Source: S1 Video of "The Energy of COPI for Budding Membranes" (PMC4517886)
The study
A cell-free reconstitution. Buffer drops about 200 µm wide, holding the COPI coat machinery (the small GTPase Arf1 and coatomer), are formed in triolein oil containing phospholipids and/or other surfactants. The authors vary the surfactants and test how the properties of the monolayer at the buffer/oil interface affect the budding of coated oil nanodroplets into the buffer.

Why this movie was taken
It shows the material recovered from the buffer drops after the reaction, placed between two cover slips. There are no cells. Only the oil signal is shown; in the methods the triolein is labelled with Bodipy-green, and bright spots carrying this label are candidate oil droplets. The coat protein channel is not shown. The field is 60 µm wide; there is a single panel. The methods describe epifluorescence imaging with a 63x oil objective, probably also used here. The surfactant mix, the frame interval and the total duration are not stated, and no clock is printed.

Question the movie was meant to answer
What do the recovered oil particles look like, how alike are they, and does the number visible change during the recording?

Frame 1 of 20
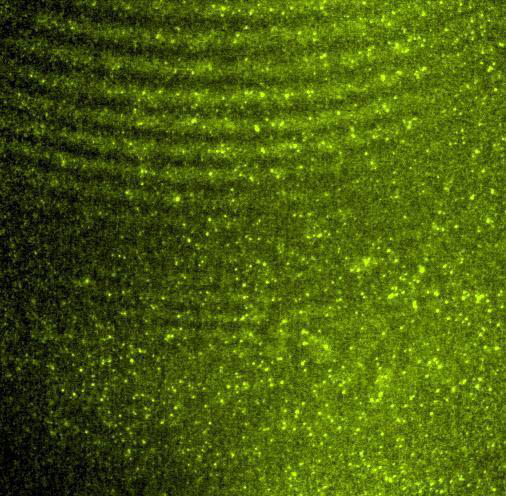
The particles here are probably the output of COPI acting on an oil surface: nanodroplets of Bodipy-labelled triolein, each enclosed by a surfactant monolayer and suspended in buffer. In other work, Arf1 loaded with GTP inserts an amphipathic helix into such a monolayer and recruits coatomer, which polymerises and bends the surface. A bud forms only if the coat's binding energy pays for the new interface, so low surface tension favours budding, and COPI-budded droplets measured about 60 nm. Budding itself is already over in this sample; the recording tests how uniform and how stable the product is.

Hundreds of separate puncta are dispersed through the recovered buffer, so labelled oil is present as many small particles rather than a few large drops. Most puncta look alike and sit near the optical resolution limit, a few tenths of a micrometre, so their true diameter could be much smaller. Brighter or irregular patches could be larger droplets, clusters or several particles overlapping. The diffuse signal probably includes out-of-focus droplets. Uneven illumination and interference fringes make brightness a poor guide to oil content or local abundance. Without the coat channel or a no-coat control, COPI origin remains an inference, and one frame cannot show motion or loss.

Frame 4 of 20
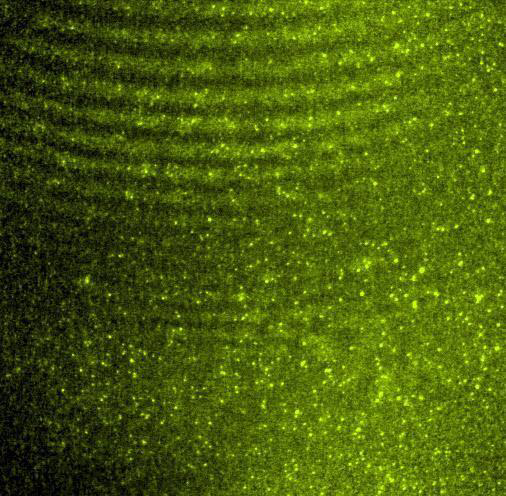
The droplets stay dispersed, and most of those in focus are held in place, probably against a cover slip. About seven in ten of the brighter puncta reappear within a quarter of a micrometre in the next frame, against about one in twenty expected by chance. A free 60 nm droplet in water should diffuse that far in a few milliseconds, so the droplets seen as sharp puncta are mostly attached, while free ones probably blur into the diffuse signal. The fixed positions also argue against bulk flow or stage drift. Attachment is not always lasting: two bright particles hold still for two frames and are gone by the third, probably released or out of focus.

One hazy patch fades by the fourth frame, perhaps a cluster loosening or leaving focus. No pair of droplets can be followed through fusion, and the puncta remain similarly small, although up to a tenth fewer are detectable by frame 4. That fits monolayers that resist rapid coalescence. Without the frame interval, mobility cannot be converted into droplet size.

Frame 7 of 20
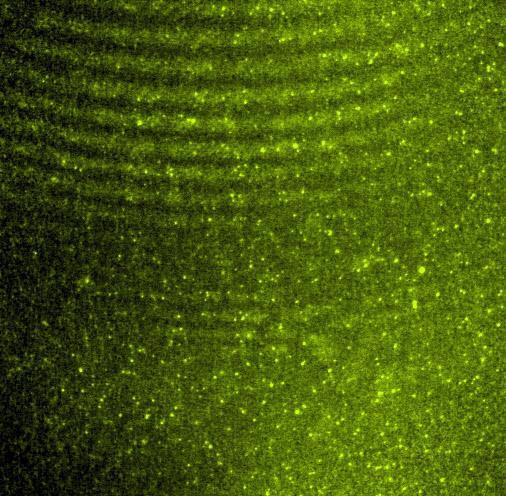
The in-focus droplet population is thinning as departures slightly outnumber arrivals. About a fifth to a quarter fewer puncta are detectable at frame 7 than at frame 1, most clearly among the droplets around the large, bright stationary particle. At each step roughly a quarter of the brighter puncta disappear from their places and a slightly smaller number appear elsewhere, so the population turns over faster than it shrinks. The loss is selective: the large particle and its elongated neighbour stay bright in place, while other bright particles disappear, one after holding position through frame 6. Another appears at frame 5, shrinks and is gone by frame 7, as expected if a droplet settles briefly near the glass and then leaves the focal layer.

Bleaching could push the faintest droplets below detection, although the persistent bright ones show no obvious dimming. Detachment from the glass or small shifts out of focus fit better. Coalescence remains possible, but no pair is seen merging and no survivor clearly gains a neighbour's oil, so fewer visible droplets does not yet mean unstable monolayers.

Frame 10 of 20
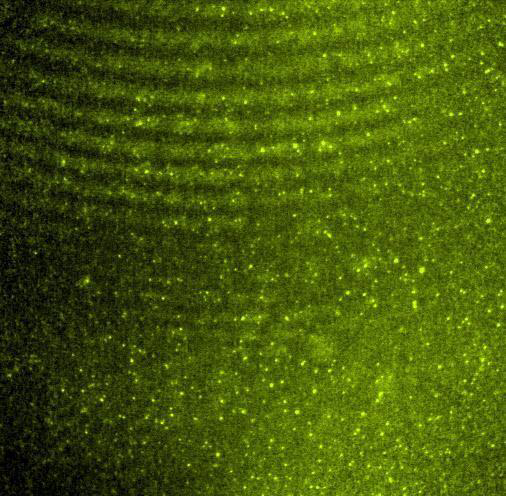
Droplets keep leaving the imaged layer, while those that stay hold their brightness, so bleaching explains little of the thinning. The bright droplets that keep their places from frame 7 to frame 10 show no overall dimming. Individual ones vary: the large stationary particle looks about a fifth weaker by frame 10 without moving, while a bright droplet close to it becomes about a fifth brighter. Bleaching cannot raise a signal, so slight shifts in focus or a changed company of touching droplets are more likely. Triolein is almost insoluble in water, so the oil itself should not dissolve away this fast.

Exchange with the buffer continues alongside. One punctum brightens over frames 8 and 9 and is weak again by frame 10, probably a droplet passing through focus or touching the glass briefly. Another bright droplet near the large particle is absent at frame 8, appears at frame 9 and is still in place at frame 10, as expected if it stuck. A bright cluster fades gradually over the same frames without a brighter droplet taking its place, which argues against its members coalescing. A row of bright particles nearby holds its positions and spacing, so these neighbours remain separate.

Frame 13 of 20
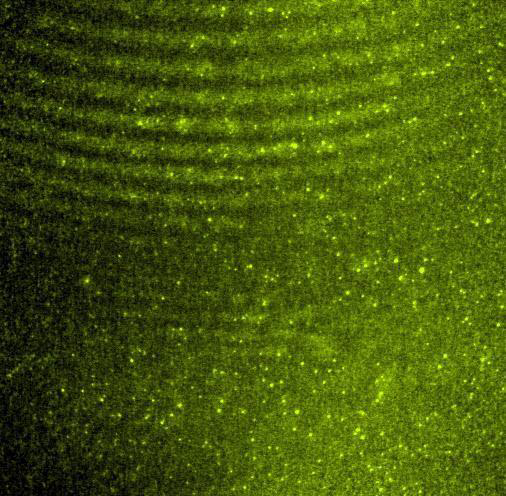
The elongated particle beside the large stationary one now shows itself to be a small cluster of droplets that is losing oil signal without merging. It is still clear at frame 11, then loses about a third of its signal by frame 13 and resolves into two spots about half a micrometre apart. Fusion would have rounded it into a single body at similar total signal, so a member has probably left or shifted out of focus. The large particle brightens again at frame 11 before weakening, which bleaching could not produce.

An isolated punctum makes the opposite change: a second spot lies against it over frames 11 to 13, roughly doubling the signal at its peak, as expected if a droplet has come into contact. Arrivals continue elsewhere too, including a bright droplet next to the large particle that was absent or faint at frame 10. One hazy patch stays put and becomes brighter over frames 12 and 13, perhaps as droplets gather or come into focus there. Departures still slightly outnumber arrivals, most puncta remain small, and no pair is seen merging, so coalescence has no direct support.

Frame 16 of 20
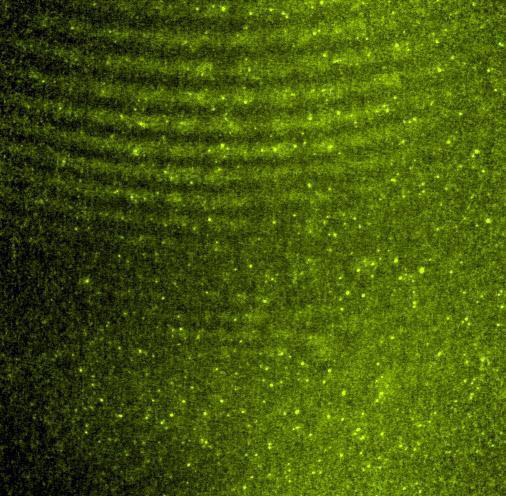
Droplets are still exchanging between the buffer and the imaged layer, and their contacts come apart. The second spot beside the isolated punctum is gone by frame 14, leaving the first in place, single and close to its former brightness. Had the two fused, the survivor should have kept both loads of oil, so this contact looks reversible. The patch that brightened at frames 12 and 13 also looks like a passing cluster or focus change: it fades at frame 14 and stays faint to frame 16, so no lasting aggregate formed.

Two other adjacent droplets sit side by side through frame 14, then both vanish by frame 15 without leaving one brighter particle. That argues against fusion, and suggests joint release from the glass or loss of focus. In the bright row, one end member stays strong through frame 15 and is weak at frame 16, while its neighbours keep their places. Gradual bleaching alone would not cause so abrupt a drop.

Nearby, a droplet that appears at frame 14 stays to frame 16, as expected if it stuck. Many small, separate puncta persist, but the population still thins, by roughly a tenth over these frames.

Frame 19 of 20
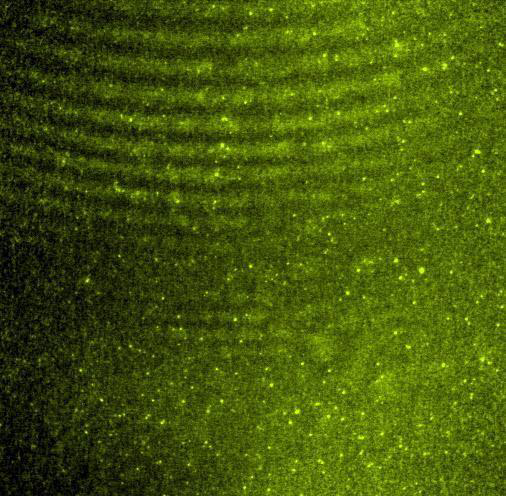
The droplets keep exchanging between the bulk buffer and the imaged layer, while others stay stuck. The elongated cluster beside the large particle loses one of its two spots by frame 18, and the other stays in place without gaining signal, so its partner's oil did not pass into it. The isolated punctum again has a second spot against it at frame 18 and is single at frame 19. A compact bright particle absent at frame 16 appears at frame 17 and is gone by frame 18, as expected if a droplet or small cluster drifts through focus. In one line of droplets, a bright member lasts to frame 17 and vanishes by frame 18, while a neighbour stays bright to frame 19. Such unequal fates fit detachment or defocus better than bleaching alone. Several new droplets near the large stationary particle at frame 19 show that arrivals continue.

The large particle shows no clear growth, and no merger can be followed, so neither coalescence nor ripening is evident. Many separate, similarly small puncta remain, so the monolayers probably still protect most droplets. The count falls by about another tenth. The true size spread remains hidden by the optical resolution limit.

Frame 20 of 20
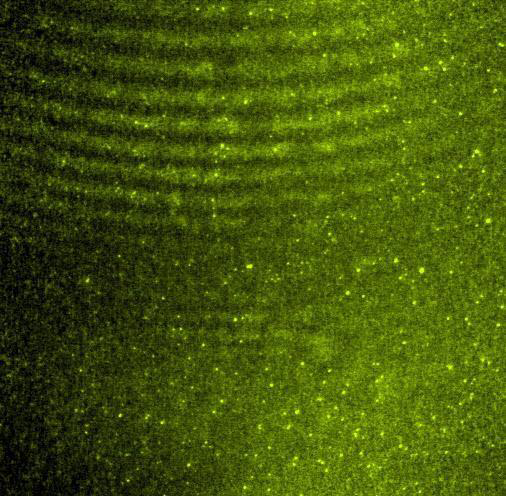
Droplets are still exchanging with the imaged layer at the end of the recording, and close contacts between them are still forming and loosening. The isolated punctum becomes brighter and elongated at frame 20, on the same side as at frames 11 to 13 and 18, as expected if a second droplet has again come to rest beside it. It was single and weaker in between, so the earlier contacts ended without lasting gain of oil. Whether one droplet returns or different ones use the same spot cannot be told, and a loosely held neighbour moving in and out of focus would look similar. Elsewhere, a compact bright particle becomes an irregular group, perhaps a cluster loosening or shifting focus. If so, its members had stayed separate while touching, as intact monolayers would allow.

Several bright particles keep their places, and many small puncta remain, with no clear net loss over this last interval. Across the movie, the thinning comes mostly from droplets disappearing one by one, probably by detachment or defocus, with bleaching a small part and no confirmed coalescence. The recovered oil therefore looks finely dispersed, although neither its true size uniformity nor its COPI origin can be read from this channel.

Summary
In other work, Arf1-GTP and coatomer bud nanodroplets of about 60 nm from phospholipid-covered oil (PMC3913038). Here budding is already over, and the Bodipy-labelled triolein is dispersed in buffer as hundreds of small, separate droplets (frame 1). Most droplets in sharp focus are held in place: about seven in ten brighter puncta reappear within a quarter of a micrometre in the next frame, far more than chance allows and far too still for free Brownian droplets. They are probably stuck to a cover slip, with free droplets blurring into the diffuse signal. The visible population turns over as droplets vanish and new ones arrive, and departures slightly outnumber arrivals, so the count falls steadily through most of the recording. Droplets that stay hold nearly constant brightness, and lost ones mostly disappear within one or two frames, so detachment or defocus explains the loss better than bleaching. Contacts between droplets form and end without a followed merger, so the surfactant monolayers probably resist rapid coalescence. Without a frame interval, none of this can be put in seconds.

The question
The movie answers partly. The recovered oil looks like many discrete puncta, mostly near the optical resolution limit (frame 1), with a few larger or brighter particles and hazy patches that may be clusters. Most look alike, but diffraction would make droplets of 60 and 150 nm look similar in width, and focus and uneven illumination confound brightness, so true uniformity is unresolved. The visible number does fall: among the brighter puncta by about a quarter by frame 7, two fifths by frame 13 and more than half by frame 20, and somewhat less if faint ones are included. That is a fall in detectable droplets, not proof that droplets are destroyed. COPI origin cannot be judged without the coat channel or a no-coat control.

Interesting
1. Droplets stay in place for very different times. Many are seen for only one or two frames, while about a quarter to a third of those at frame 1 still have a punctum in the same place at frame 20, and one that arrives at frame 9 stays to the end. Adhesion to the glass may be weak for some and lasting for others, perhaps depending on the coat or surfactant left on the droplet. Confident of the sticking, unsure of the cause. Test with passivated cover slips, focal stacks and a label for coatomer.

2. A few stationary particles are much brighter than the rest, and at least one is a cluster: the elongated particle beside the large one resolves into two spots by frame 13 and loses one of them by frame 18, while the other stays without gaining signal. Other bright particles could be clusters too, or larger droplets formed without coat, such as by mechanical emulsification. Moderately confident for the elongated one, low for the others. Test by electron microscopy, coatomer colocalisation and a reaction lacking Arf1 or coatomer.

3. Droplets appear to touch and part without fusing. One isolated punctum gains a second spot on the same side at frames 11 to 13, 18 and 20, and is single and close to its former brightness in between. For submicrometre triolein droplets, aggregation is described as typically rapid and reversible, with monolayer fusion the slow step; phosphatidylcholine-rich monolayers resist fusion and phosphatidylethanolamine promotes it (PMC12692553). A loosely held neighbour moving in and out of focus could mimic contact. Moderate to low confidence. Test by mixing droplets carrying two different oil dyes and varying the surfactant.

